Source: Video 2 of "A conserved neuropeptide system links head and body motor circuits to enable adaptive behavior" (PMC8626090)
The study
The authors ask how NLP-12, a worm neuropeptide related to mammalian cholecystokinin, and two receptors, CKR-1 and CKR-2, affect movement with and without food. They compare wild-type, mutant and overexpressing worms by filming them and scoring posture and path.

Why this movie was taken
It is the wild-type example for the early window of the food-removal assay (0-5 min off food), which the authors call area restricted search (ARS, the yellow label). A companion movie shows a later window. A single well-fed one-day adult is moved to an intermediate plate without bacteria, then to an unseeded agar assay plate and filmed. One panel, plain transmitted-light greyscale; no fluorescent marker. The caption says a 20-s video sped up 4×; it is unclear whether 20 s is real or playback time. Original recording was about 30 frames per second. No clock or scale bar. The text does not say whether the plate or camera was moved during filming.

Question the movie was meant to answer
How does a wild-type worm move, bend and steer in the first minutes after being taken off food?

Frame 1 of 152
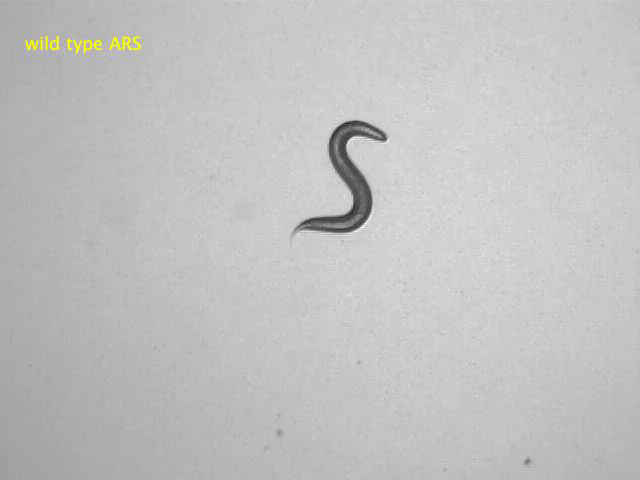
A wild-type adult worm, minutes off bacteria, lies on bare agar in an S-shaped crawling posture. *C. elegans* crawls on its side, so these bends are dorsoventral: body-wall muscle shortens on one side while the opposite side relaxes. From other work, cholinergic motor neurons excite the contracting side and GABAergic neurons inhibit the opposing side. B-type motor neurons drive forward waves, partly by sensing the bend ahead, and A-type neurons drive reversals. Head motor neurons such as SMD and RMD swing the head and so steer. Recent food loss normally promotes reversals and sharp turns that keep the worm near where food was last met. NLP-12, released mainly from the stretch-sensitive interneuron DVA, is a candidate modulator of this motor output through CKR-1 and CKR-2; this animal supplies the intact baseline.

The blunt, rounded end is the head and the fine, whip-like end is the tail. The anterior body is hooked deeply to one side, the posterior midbody bends the opposite way, and the tail tip curves slightly back, as expected of alternating muscle activity along the body. The strong anterior bend could be an ordinary head swing or the start of a turn. A single frame cannot show direction or speed.

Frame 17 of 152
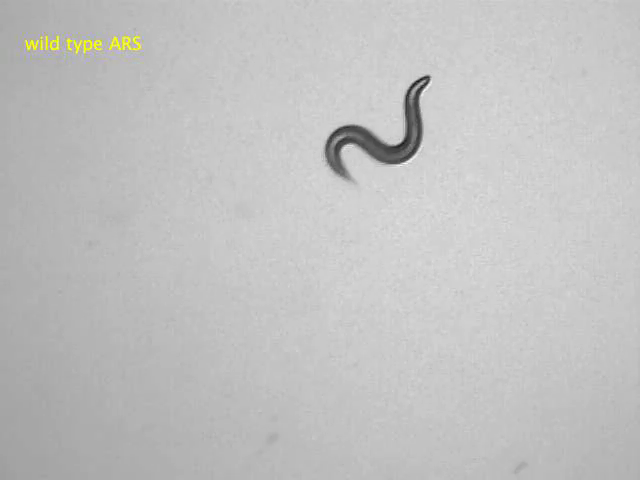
The worm is crawling forward, so the deep anterior hook in the first note was part of an undulation and did not become a sharp turn. The head first curls further into that hook for about three frame steps, deepening it from roughly 160° to 200°. It then straightens, swings to the opposite side and starts a new bend, and by the end its tip is curving back again. Meanwhile the original anterior bend stays nearly fixed on the agar as the body slides through it, ending near the tail, and the old posterior bend runs off the tail tip. Bends therefore pass head to tail, pushing against the agar to drive the animal forward.

This fits forward-circuit activity, probably head motor neurons setting each new bend and B-type neurons relaying it. If 20 s is real time, this near-complete head cycle takes about 2 s, typical of crawling. No reversal occurs. NLP-12 release is not visible. The agar marks hold still until they streak slightly in the last frame, so the plate or camera is probably just starting to move and nearly all of the displacement so far is crawling.

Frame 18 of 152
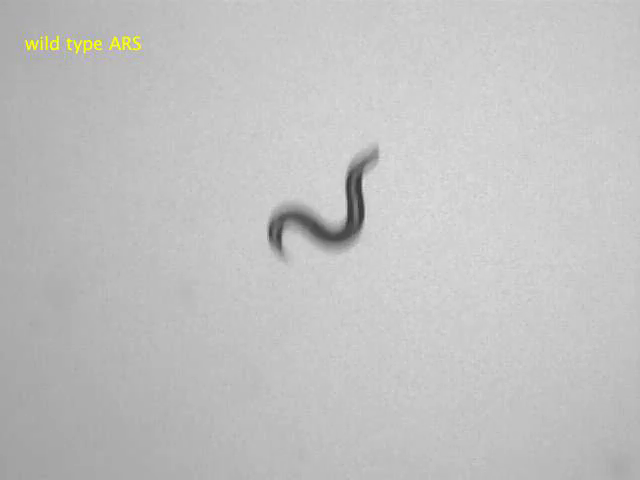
The worm itself did little over this single-frame step: it holds the same phase of its forward wave. The head is still bent slightly to one side, the deep midbody bend sits at the same point along the body, and the opposite bend is still near the tail.

The large displacement is not locomotion. Head, bends and tail all move together by nearly half a body length, and faint marks on the agar shift with them, which strengthens the earlier suspicion that the plate or camera was moved, probably to recentre the animal. Nor is it a reversal, although the shift is partly tailward: a reversing worm would slide back through its own bends, with waves passing tail to head.

From other work, plate vibration or tapping can excite touch receptor neurons and trigger reversals. No such response is visible yet, but a reversal soon after this would not necessarily reflect food-loss search.

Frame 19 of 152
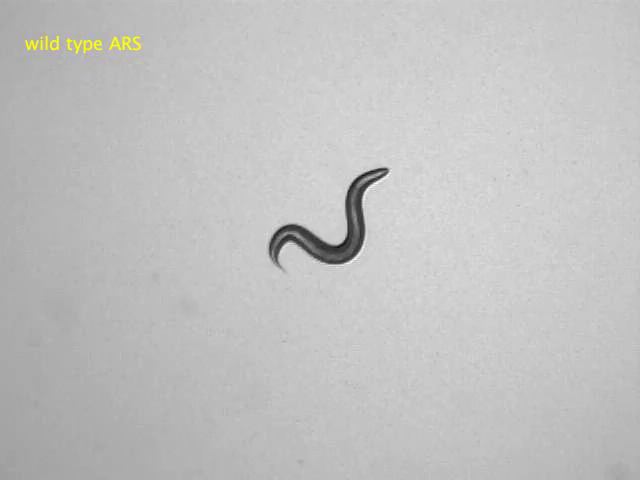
The worm keeps its forward-crawling posture and has barely advanced its wave. The deep midbody bend and the opposite bend near the tail keep nearly the same place and depth along the body. Most of the displacement is again shared with the faint agar marks, so it comes from the plate or camera rather than from crawling. The worm is now sharp, suggesting that this movement has largely stopped.

Relative to that shared shift, only the head tip moves noticeably, reaching slightly farther forward and toward the side it was already bending to. This is probably the continuing head swing, with head motor neurons such as SMD and RMD shortening muscle on that side, although blur in the previous frame makes the change uncertain. The blunt head and finely tapered tail are now clear, confirming the polarity given earlier. The worm shows no reversal or abrupt flattening of its bends, so the disturbance has not visibly triggered an escape, though one step is too short to exclude a delayed response.

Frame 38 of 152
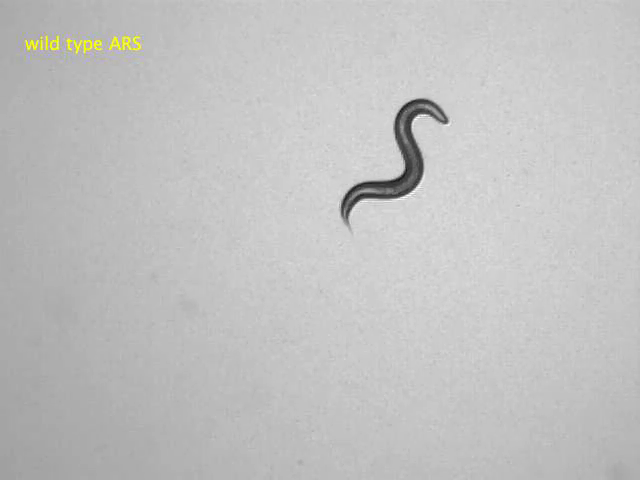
The worm stays in forward crawling and completes just over one undulation cycle. The head deepens its bend, swings well over to the opposite side, then returns and curls again in the original direction. The deep midbody bend stays almost fixed on the agar until the tail slides out of it, while the newer head bends become midbody bends. This renewed head-to-tail wave supports forward-circuit drive, with head motor neurons probably setting each alternation and B-type neurons relaying it through the body wall.

The agar marks now stay put, so the net advance of roughly 0.4 body length is real crawling. The two large head swings nearly cancel, leaving the overall heading little changed. The final head bend is deeper than the matching one a cycle earlier; whether it steers the worm depends on what follows.

No reversal has followed the plate or camera movement. Since touch-evoked reversals usually start within about a second, a delayed escape is now less likely, if 20 s is real time.

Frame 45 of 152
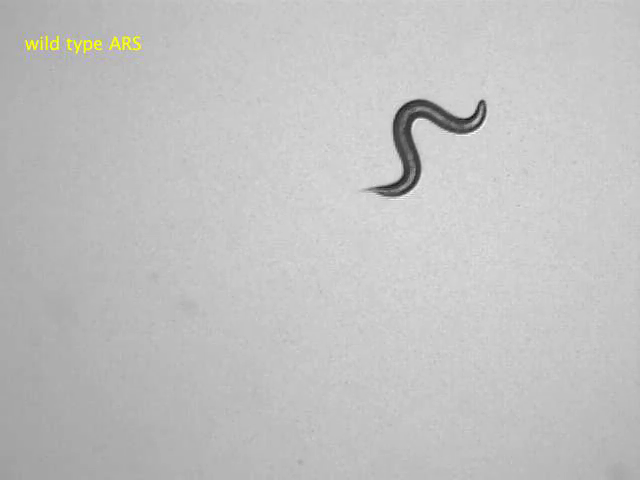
The worm keeps crawling forward and makes about half an undulation cycle, so the deep head bend left open in the last note did not become a sharp turn. The head extends out of that bend, then its tip curls strongly to the opposite side. The old bend's crest stays almost fixed on the agar while the body feeds through it, turning it from a head bend into an anterior-body bend. The midbody bend now lies near the tail, and the tail has slid out of its old curve.

Head motor neurons have probably switched which side they excite, while B-type neurons maintain the bends behind. Early in the swing, the nose tip briefly flicks toward the new side before straightening. This may be a foraging movement, which other work links to RMD and sensory neurons such as IL1 and OLQ, superimposed on the slower steering swing.

The new counter-bend should offset much of the previous deflection. No reversal appears.

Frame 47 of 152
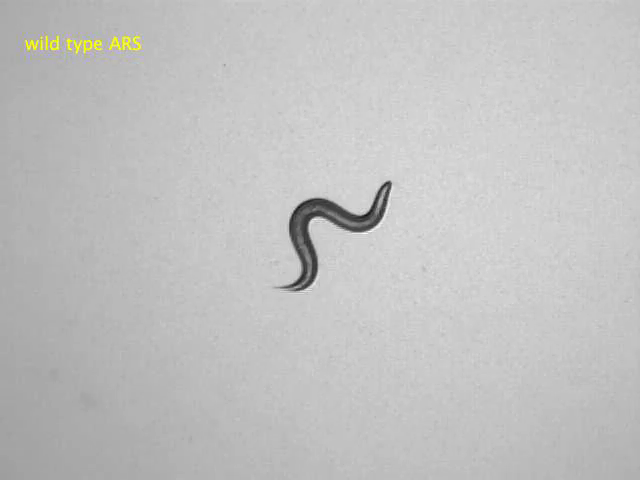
The worm crawls on through a second recentring of the plate or camera. The body and the faint agar marks shift together by about two-thirds of a body length, so almost none of this displacement is locomotion. Once the shared shift is discounted, the nose and tail tip have both advanced slightly, while the midbody bend stays nearly fixed on the agar. The worm is therefore still sliding forward through its own bends.

The head has changed most. Its tight tip curl has opened, and the head now extends nearly straight ahead of the counter-bend, which sits farther back along the body. Head motor neurons have probably begun to release the contracting side, the usual prelude to the next swing, while the older bend is passed on to the anterior body-wall muscle.

The worm does not flatten its bends or reverse, but two frames, roughly a quarter of a second if 20 s is real, are too short to rule out a delayed response to the movement.

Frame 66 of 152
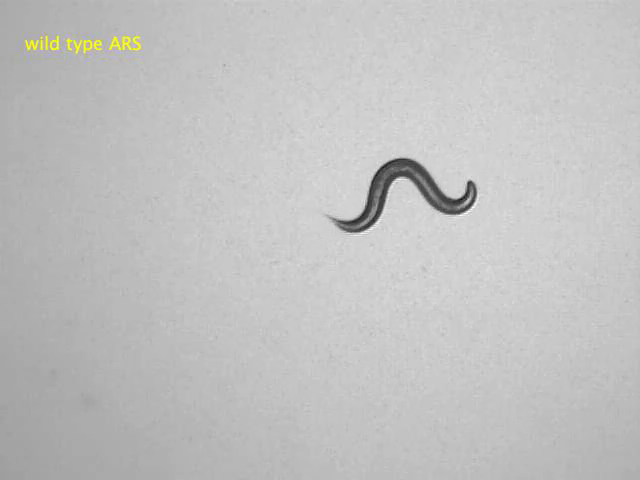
The worm sustains forward crawling through nearly one more undulation cycle and steers by about 25° as it goes. Its nose first dips back into the counter-bend for one step, a brief flick. The head then swings out into a deep bend on the other side, which it holds while the body feeds into it, before the tip quickly curls back to the first side. The former anterior counter-bend stays almost fixed on the agar until it lies near the tail, the old midbody bend runs off the tail tip, and the new head bend becomes the midbody bend. Head motor neurons are probably alternating, with B-type neurons carrying each bend rearward.

The agar marks are stationary, so the advance of about 0.4 body length is real crawling. The body axis tilts toward the side of the large head swing, and because the undulation phase nearly matches the start, most of that tilt is a real change of course.

With no reversal in about 2.5 s, if 20 s is real, a delayed touch response to the second recentring is unlikely. These repeated bends could engage stretch-sensitive DVA, but neither its activity nor NLP-12 release is visible.

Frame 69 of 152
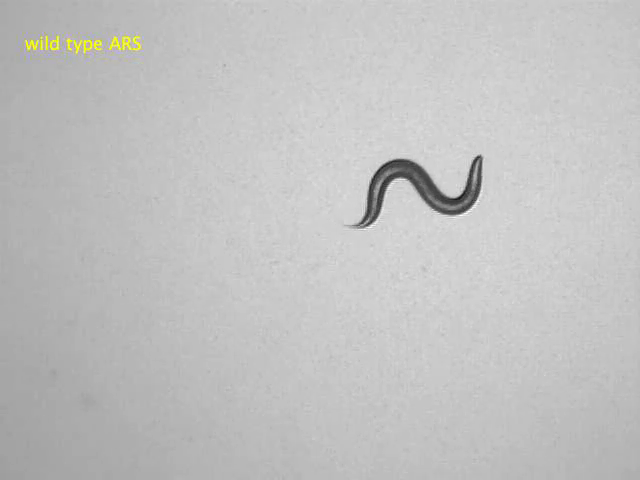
The worm keeps crawling forward by feeding its anterior body through the newest head bend, so the tight tip curl in the last note opens without becoming a sharp turn. The nose extends along the direction it was already pointing, while the crest of that bend stays almost fixed on the agar and therefore comes to lie farther back along the body. The midbody bend also holds its place, the tail slides forward out of its old curve, and the agar marks do not move, so the roughly one-tenth body-length advance is real.

Head motor neurons have probably begun to release the contracting side at the tip, while more posterior body-wall muscle takes over the bend through B-type relay. The same sequence followed the earlier tip curl.

The head now points steeply away from the side of the recent steer, which may offset it. No opposite head bend has clearly formed yet, so the net heading remains unsettled.

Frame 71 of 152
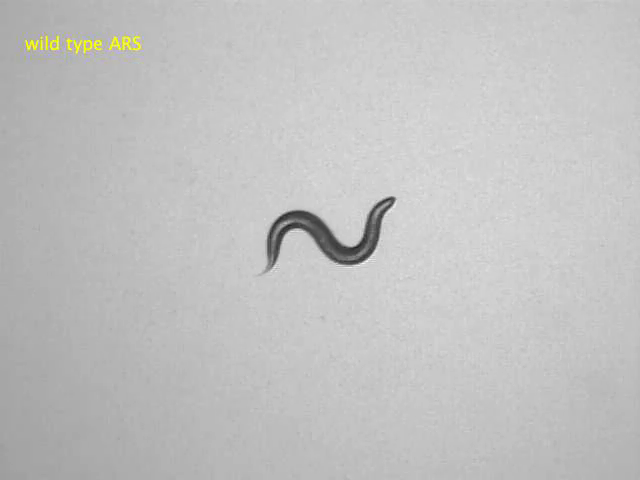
The worm begins the opposite head bend that was still missing in the last note, so its forward rhythm continues and the steep head excursion is being reversed rather than built into a sharp turn. The front of the head now curves away from the side of the earlier curl, while the anterior and midbody bends behind it nearly hold their places on the agar. Head motor neurons such as SMD and RMD have probably switched the side they excite, while B-type neurons maintain the older bends.

Most of the displacement, about half a body length, is shared with the agar marks, making this a third recentring. Discounting it, the nose and tail tip both advance by less than a tenth of a body length, so the worm is still sliding forward through its bends.

The new bend brings the head back toward the side of the recent steer. No reversal appears, but roughly a quarter of a second, if 20 s is real, is too short to exclude a delayed touch response.

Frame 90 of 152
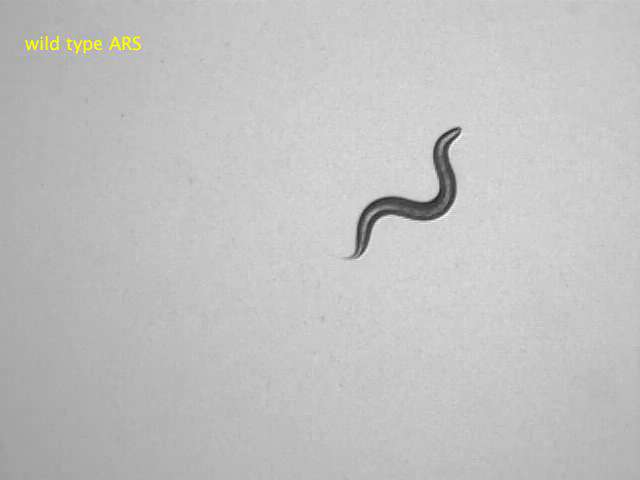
The worm steers while crawling forward: over one more full undulation cycle, unequal head bends swing its heading by about 20° without interrupting the forward wave. The opposite head bend grows to moderate depth, then the tip curls back sharply and hooks through more than a right angle, before straightening and starting the next swing. The hook never closes onto the body, so this is not an omega turn.

The old anterior bend stays nearly fixed on the agar until it lies near the tail, and the agar marks are stationary, so the advance of roughly 0.4 body length is real. Because the undulation phase nearly matches the start, the heading change is mostly genuine. It turns the worm away from the earlier gentle steer, which therefore led to no sustained turn.

Head motor neurons, such as SMD, probably drove one side harder or longer, while B-type neurons passed the deeper bend rearward. NLP-12 could bias this output, but its action is not visible. With no reversal in about 2.5 s, if 20 s is real, a delayed response to the third recentring is unlikely.

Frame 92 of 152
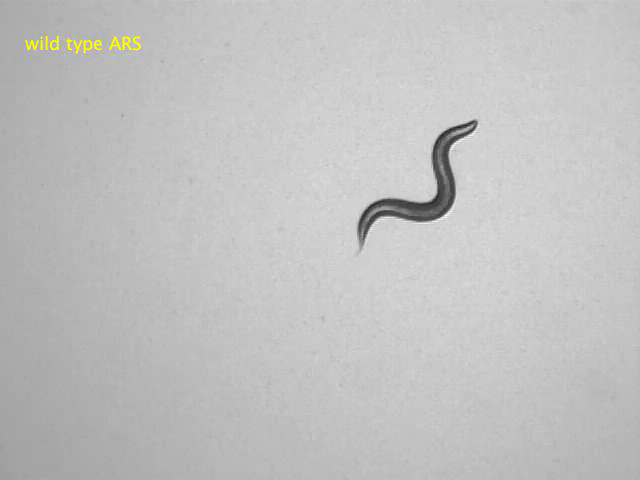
The worm keeps crawling forward while its nose makes a quick side-to-side movement on top of the slower head swing. The nose first bends farther into the newest head bend, then its tip curls back the other way within one frame step, leaving a small counter-bend at the front. Meanwhile the neck bend deepens and the midbody bend stays nearly fixed on the agar. The tail slides forward and its tip loses its sideways hook. The agar marks hold still, so the advance of a little under a tenth of a body length is real.

The tip reverses in roughly a tenth of a second if 20 s is real, far faster than the roughly 2-s undulation. This resembles the earlier nose flick and is probably foraging, with RMD acting on the foremost head muscles while slower head drive holds the neck bend. The start of the next full swing could look similar, so whether the counter-bend spreads rearward will help separate them.

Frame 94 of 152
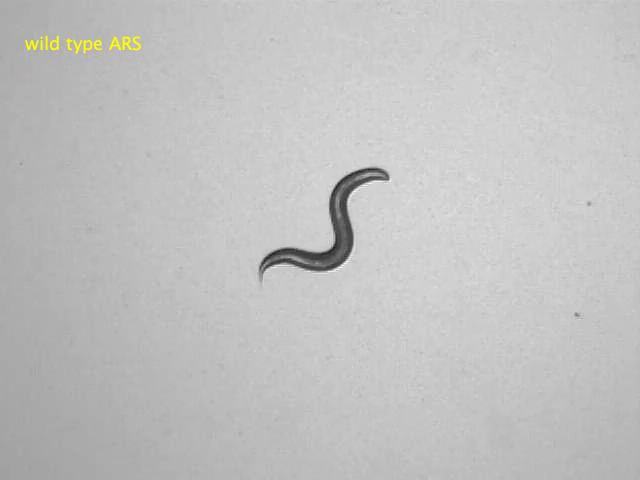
The worm keeps crawling forward, and its nose swings back into the slower head bend, which supports reading the last tip movement as a foraging flick. The small counter-bend disappears instead of spreading rearward, and the nose now curves strongly to the same side as the neck. The foremost head muscles have probably switched sides again under RMD control, while slower head drive, perhaps through SMD, keeps the neck muscle shortened on one side throughout.

Most of the displacement, about half a body length, is shared with the agar marks, so this is a fourth recentring. Relative to the agar, the nose and tail tip advance by less than a tenth of a body length, while the midbody bend stays nearly fixed. The deepened head bend could turn the worm to that side, but the next swing may cancel it. No reversal appears, though this interval is again too short to exclude a delayed touch response.

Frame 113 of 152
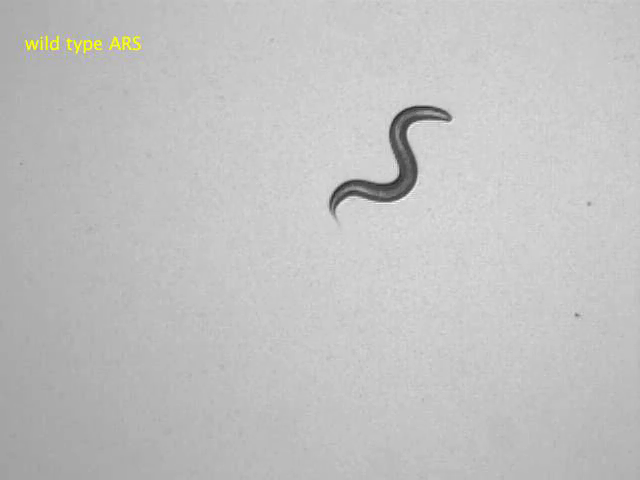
The worm sustains forward crawling through one full undulation cycle and holds its course, so the deepened head bend in the last note did not become a turn. The nose first follows that bend further, to about 150°, then curls sharply to the opposite side, builds a bend of similar depth, and finally swings back. Unlike the earlier flick, this counter-curl persists and travels rearward to become the midbody bend, settling at about 120°, so it was a true steering swing, probably set by SMD-type head motor neurons and relayed by B-type neurons.

The old neck bend stays nearly fixed on the agar until it lies near the tail. The agar marks are stationary, so the advance of about 0.4 body length is real. The matching postures at start and end show almost no heading change: large opposing head bends have balanced.

With no reversal in about 2.5 s, if 20 s is real, a delayed response to the fourth recentring is unlikely. In other work, wild-type worms averaged about 16 large reorientations in the first 5 min off food, roughly one per 19 s (PMC4148232), so their absence in this short stretch does not mean search is absent.

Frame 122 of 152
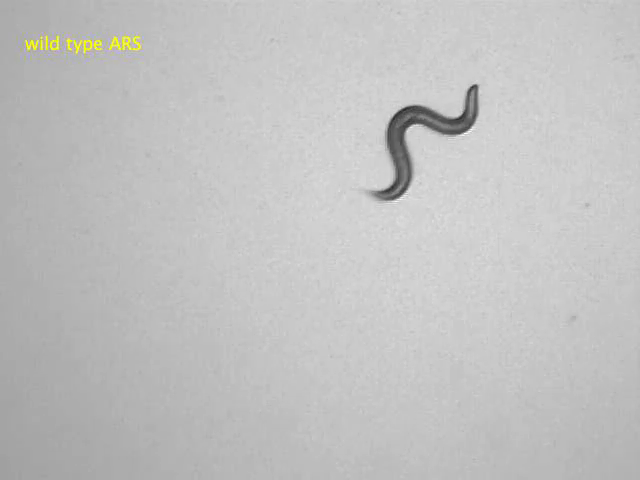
The worm keeps crawling forward and makes about half an undulation cycle, switching its head from one side to the other on the usual schedule. The nose first flicks toward the opposite side for one frame step and returns, then follows the existing head bend further round. That movement vanishes without spreading into the neck, so it is probably a foraging flick driven by RMD. The tip then hooks the opposite way, and the hook grows into a counter-bend of more than a right angle before the nose starts to straighten ahead of it. Because this bend persists and moves back from the tip, it is a full head swing rather than a flick, probably as SMD and RMD shift excitation to the opposite head muscles.

Behind it, the anterior and midbody bends stay nearly fixed on the agar while the tail slides out of its old hook, as expected if B-type neurons are still relaying the wave. The deep counter-bend could steer the worm, but the next swing may offset it as before.

In the last frame the agar marks smear and shift slightly, so a fifth recentring is probably beginning, too recently to judge a touch response.

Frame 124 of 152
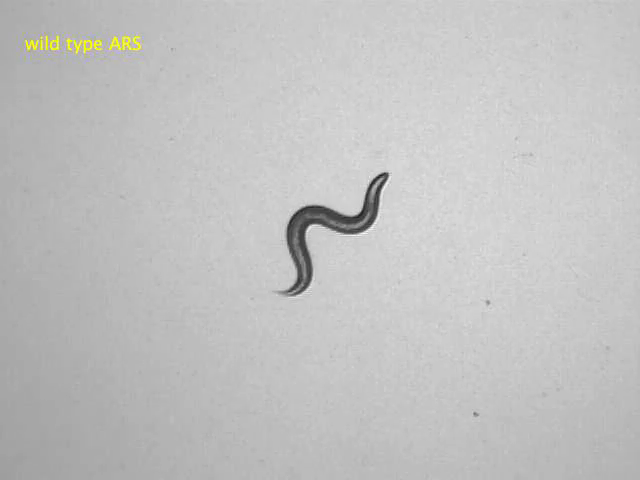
The worm keeps crawling forward and begins to swing its head out of the deep counter-bend, so that bend is not tightening into a sharp turn. The front of the head now leans toward the opposite side, leaving a shallow new curve ahead of the older one. SMD and RMD have probably begun to shift excitation across the head muscles. A foraging flick could look similar at first, so the new curve must spread rearward to confirm a full swing.

The fifth recentring suspected in the last note is confirmed: worm and agar marks share a shift of more than half a body length. Relative to the agar, the nose and tail tip advance by less than a tenth of a body length while the anterior and midbody bends nearly hold their places, consistent with continued B-type relay. The worm neither flattens its bends nor reverses, but a delayed touch response cannot yet be excluded.

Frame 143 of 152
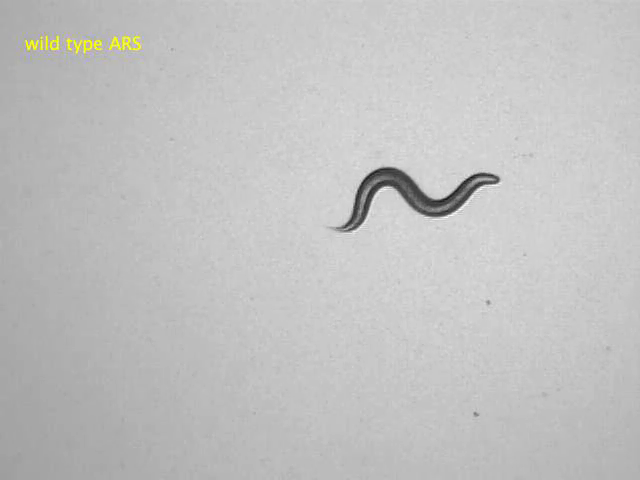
The worm steers while crawling forward: over one full undulation cycle, unequal head bends swing its heading by roughly 30° toward the side its head was starting to lean to. That shallow new curve deepens into a bend of well over a right angle and travels rearward to become the midbody bend, so it was a full swing and not a foraging flick. The head bend back the other way is smaller, so it does not cancel the first. SMD-type head motor neurons probably drove one side harder or longer, with B-type neurons relaying both bends.

The previous deep counter-bend stays nearly fixed on the agar until it lies near the tail. The agar marks are stationary, so the advance of nearly 0.4 body length is real, and the similar phase at start and end makes the heading change mostly genuine.

With no reversal in about 2.5 s, if 20 s is real, a touch response to the fifth recentring is unlikely. The nose tip now bends over again, either a flick or the next swing. Whether NLP-12 biased this turn cannot be seen.

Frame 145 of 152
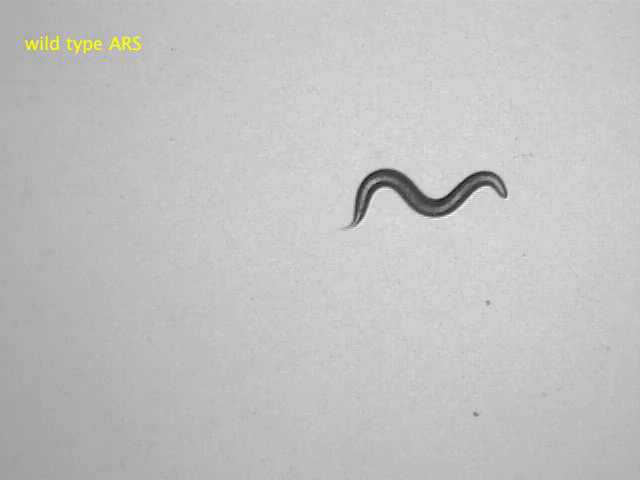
The worm crawls on and starts its next full head swing, which favours that reading of the nose movement left open in the last note. The tip bend grows steadily and spreads back into the neck until the head curves through roughly a right angle. The earlier foraging flick, by contrast, reversed within one or two frame steps. SMD and RMD motor neurons have probably shifted excitation to this side of the head muscles. The change takes roughly a quarter of a second if 20 s is real, so the head can recurve much faster than the whole wave cycles.

Behind the head, the anterior and midbody bends nearly hold their places on the stationary agar while the tail slides forward by less than a tenth of a body length, as expected if B-type neurons keep relaying the wave. The new bend is on the same side as the recent 30° turn, so it could extend that turn, but the return swing will decide. The worm shows no reversal or omega turn.

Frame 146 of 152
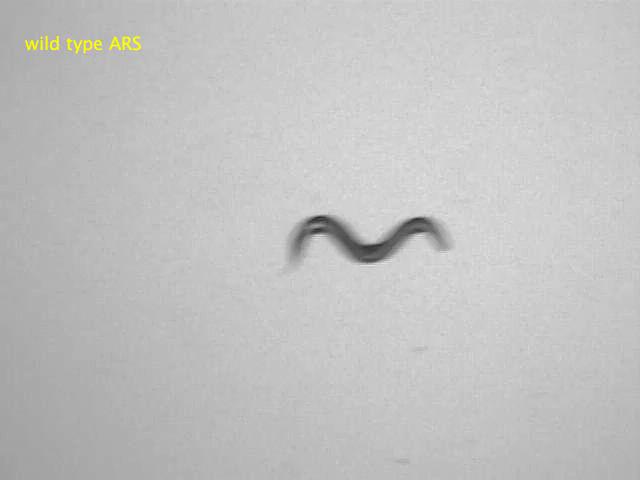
The worm keeps its forward-crawling posture and holds almost the same phase of its wave. The new head bend, the opposite midbody bend and the posterior bend keep nearly the same depth and order along the body, so head and body-wall muscles are probably maintaining the same pattern of contraction through this single step.

Nearly all of the displacement, roughly 0.4 body length, is shared with the smeared agar marks, so a sixth recentring is under way. The tailward part of that shift is not a reversal. Relative to the agar, the nose and tail may have slid forward slightly, but that is close to the blur. The head looks a little less steeply angled, which could mean its bend is starting to open, though blur could produce this too.

Whether this bend extends the recent 30° turn therefore stays open, and it is too early to judge a touch response to the plate or camera movement.

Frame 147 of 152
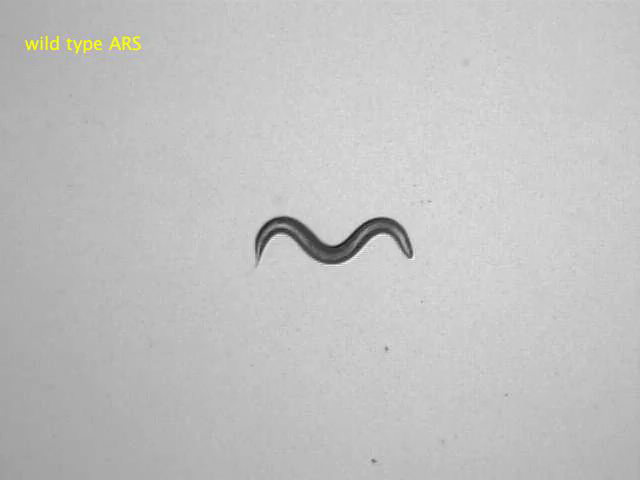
The worm is still crawling forward, and its head keeps bending to the side of the recent 30° turn. Relative to the agar, the nose reaches about 5% of a body length farther into that bend, and the head now points more steeply. The suggestion in the last note that the bend was starting to open was therefore probably a blur effect. SMD and RMD motor neurons are probably still keeping the head muscles shortened on this side, though blur in the previous frame makes the exact change uncertain.

Most of the displacement, roughly 0.15 body length, is shared with the agar marks, so it is the rest of the sixth recentring. The worm and marks are sharp again, so this movement has largely stopped. The opposite midbody bend and the posterior bend keep their order and depth, as expected if B-type neurons are holding the forward pattern. The worm shows no reversal or flattening, but one step cannot exclude a delayed touch response. Whether this bend extends the turn still depends on the return swing.

